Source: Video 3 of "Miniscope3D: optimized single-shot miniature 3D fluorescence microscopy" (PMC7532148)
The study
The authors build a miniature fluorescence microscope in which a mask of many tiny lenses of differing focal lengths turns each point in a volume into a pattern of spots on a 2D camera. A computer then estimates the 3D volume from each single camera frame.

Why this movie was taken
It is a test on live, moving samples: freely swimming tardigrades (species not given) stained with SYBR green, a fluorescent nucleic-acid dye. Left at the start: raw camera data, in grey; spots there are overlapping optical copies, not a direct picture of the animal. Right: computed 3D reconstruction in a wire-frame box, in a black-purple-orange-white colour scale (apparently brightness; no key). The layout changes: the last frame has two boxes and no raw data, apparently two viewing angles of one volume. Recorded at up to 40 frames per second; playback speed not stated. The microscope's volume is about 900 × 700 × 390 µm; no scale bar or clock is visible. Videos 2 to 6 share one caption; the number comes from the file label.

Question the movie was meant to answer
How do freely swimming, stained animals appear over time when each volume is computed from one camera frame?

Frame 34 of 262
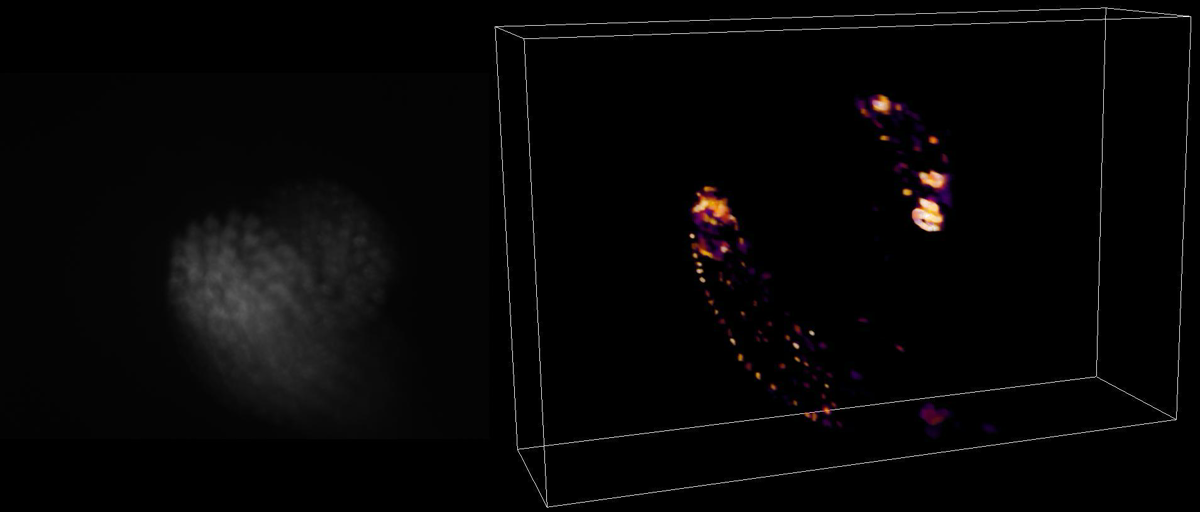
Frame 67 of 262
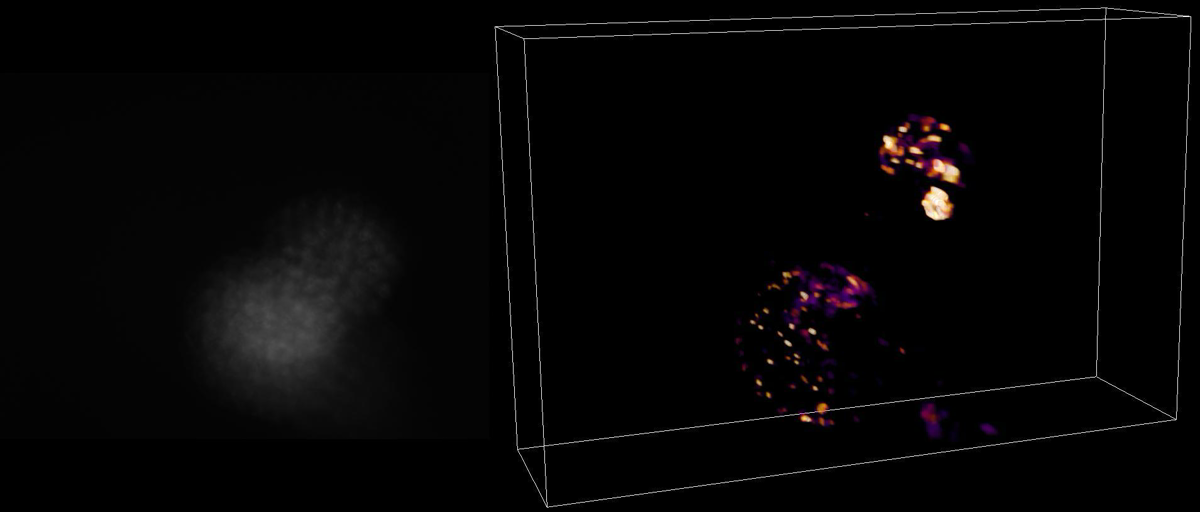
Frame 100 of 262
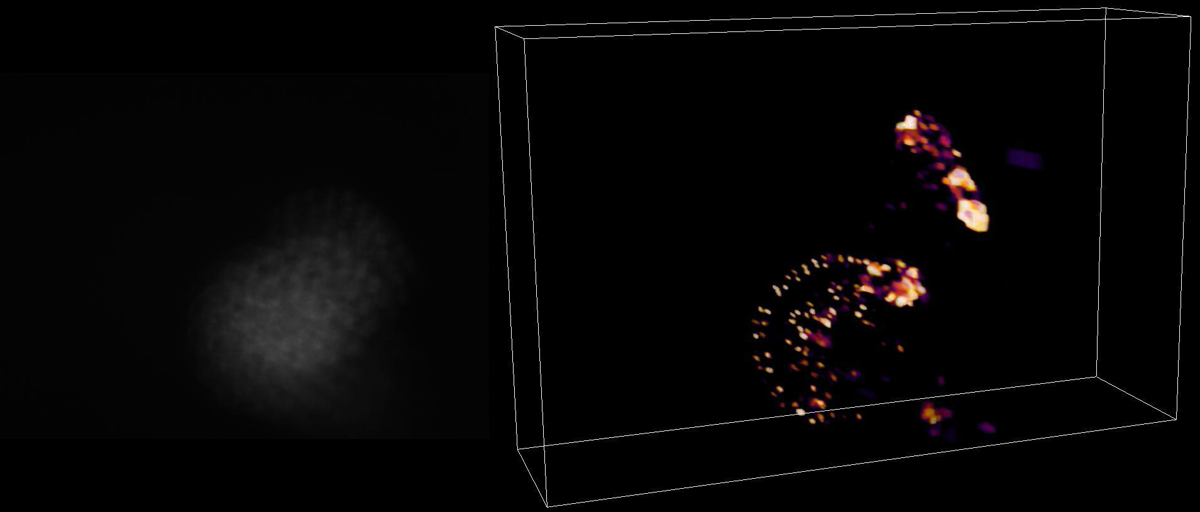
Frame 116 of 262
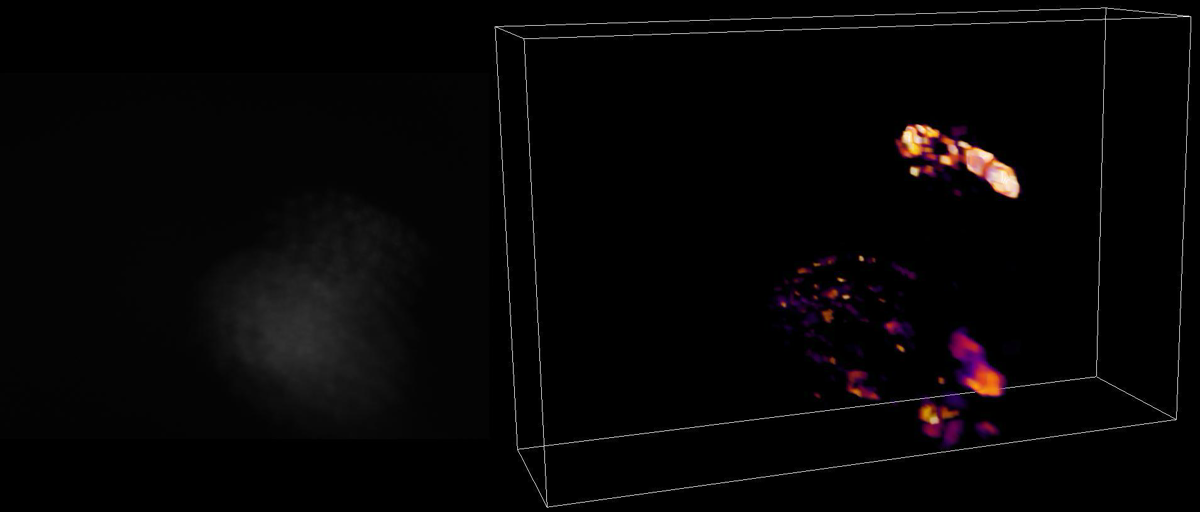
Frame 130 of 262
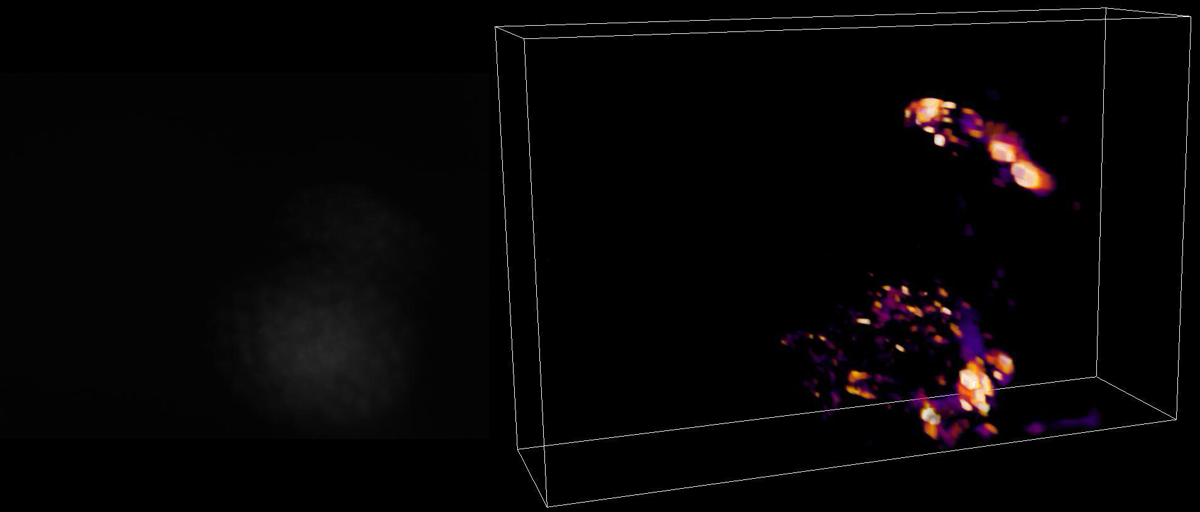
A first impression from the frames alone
An ordered lattice of probable epidermal nuclei keeps its order while the trunk bends, so it could serve as a natural strain gauge. Seen: small discrete points form an even row along the outer curve and a loose array over the trunk (30, 45, 53, 97, 105; replay 202, 209, 247-254). They keep their order from nearly straight to strongly curled postures. Established: tardigrade epidermis is a single cell layer beneath the cuticle, and storage cells float free in the cavity. Inference: the points are probably epidermal nuclei moving with the body wall. If so, their spacing would show where the wall stretches, shortens or only pivots in a freely moving animal. The visible outline becomes much shorter and rounder from 202 to 209. Local compression of spacing would mean the wall itself shortens; unchanged spacing would mean the trunk has only tilted in depth.

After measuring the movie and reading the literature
Stained dots keep places while tardigrade moves
In a 3D movie of one moving, DNA-stained tardigrade, 34 small bright dots could each be followed for at least 15 frames while it slowly shifted a curled posture, but dots were lost in its fastest bends, so the movie does not show how the skin stretches.

The second tardigrade enters from the lower edge of the volume, its rear out of view, and swings its front end while the lower trunk stays put. Small bright dots cover its trunk, and a row follows the convex side. The first reader proposed skin nuclei in an ordered lattice that keeps its order through bending and so could report stretch.

Two parts of that claim fail. Order across the large bends is not shown: frames in between are smeared, and 12 dots reach 206 from 201 and 9 reach 209 from 206, against 9.7 and 6.8 in jittered controls. Nor is a lattice shown. Short stretches look even, but the tracked row is more even than random dots with a minimum separation in only one of four frames. Missed dots weaken this test, so a lattice is unproven, not disproved. Stretch was not measured at all.

What survives is persistence in slow movement, in one animal. From 241 to 257, 48 to 65 dots link across every frame pair, against 17 to 31 when positions are jittered. Thirty-four tracks last at least 15 frames, and 84 to 93% of neighbour pairs among long-lived dots persist; selecting those dots and assuming a smooth map both favour this figure. The dots travel a median of 9 pixels while a background dot stays within about half a pixel, so a fixed reconstruction grid is not the cause. From 254 to 259, 33 of 60 dots are followed, less securely.

The rounder outline at 209 is partly explained: side panels show the head and upper trunk arching across depth at 209 to 212. Wall shortening cannot be measured, because dots are lost and depth is blurred.

Epidermal nuclei are the best identity, by inference. The dye binds nucleic acid, and published sections show nuclei in this tissue. Storage cells, distributed through the body, fit the outer row less well. Muscle or nerve nuclei are not excluded, and nothing here tests cell type.

Similar rows or arrays are visible, untracked, in Videos 2 and 5, faint in Video 6 and not clear in Video 4. The source paper displays the row in Fig. 3c but does not describe or track it in the passages read; Fig. 1 was not opened. Following labelled cells in a deforming animal is established in Hydra. What remains is modest: slow tardigrade bending is trackable dot by dot, and the original volumes would be needed to measure strain.

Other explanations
(1) Reconstruction artefact: a sparsity-constrained, non-negative solver may turn smooth stain into dots. For: the prior; dots vanish or smear in fast frames. Against: identity over 16 frame pairs with about 9 px net travel while a background dot stays put. Solver behaviour on irregular points was not simulated. About 8% for persistent dots; faint purple speckle may well be this.
(2) Storage-cell or other body-cavity nuclei. For: 137 storage cells are distributed throughout one Hypsibius; depth cannot place dots inside the outline. Against: free cells should drift, yet 84-93% of neighbour edges are kept (with the selection noted). Slow drift over 16 frames might be too small to see. About 12% for the outer row, higher inside the outline.
(3) Muscle nuclei, muscle attachments or peripheral nerve cells, also fixed to the wall. Not separable here. About 12%.
(4) Surface bacteria or stained cuticle granules. Not excluded. About 5%.
(5) Separate question, the evenness of the row: a silhouette collects dots into a line, and spacing is not distinguishable from random with minimum separation in 3 of 4 frames. Likely contributor, about 50%.

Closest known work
Nearest in method, PMC8528277 (opened in passages): single neurons tracked in contracting Hydra using local deformation of neighbours. Same principle of labelled cells followed in a deforming body; different animal and no body-wall nuclei.
Nearest in tissue, PMC4829535 (opened in passages): confocal of Hypsibius epidermis, cytotardin belts with DNA counterstain. Fixed animals, no motion.
Source paper PMC7532148 (opened in passages): same recording, dots shown in Fig. 3c, no measurement.
PMC10924213 (opened in passages): no EdU uptake in epidermal cells of growing Hypsibius, suggesting some cell constancy; no mechanics.
PMC6511223 (opened in passages): nanoCT with 137 storage cells, relevant to the rival.
PMC11116526 (opened): no match for nuclei, epidermis, SYBR or surface area.
PMC11410187 (abstract only): tardigrade path and leg tracking.
What is left as new: a count of how many dots stay trackable in one live tardigrade, and when tracking fails.

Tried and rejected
Nearest-neighbour matching gave matches above a shifted null but was less specific; replaced by local-affine linking with jittered controls. The first outer-row extraction picked up the wire-frame line and was discarded; redone without it. In the nearest-neighbour spacing test, mean/SD was 1.03, 1.55, 1.21 and 2.25 at 179, 202, 245 and 254: no consistent lattice signature, and edges and overlap make it inconclusive. Edge ratios across 201-206 (1.09, IQR 0.79-1.15, 17 edges), 204-206 (0.98, 24 edges), 206-209 (1.03, 6 edges) and 209-216 (0.48, 1 edge) were not used because linking was near the jittered control. The automated side-panel head position locked on to the first animal at 207-208 and mixes both animals elsewhere, so only the images are used. No convex-versus-concave comparison was made: concave dots overlap other tissue, and 3D distances are not available from the rendering.

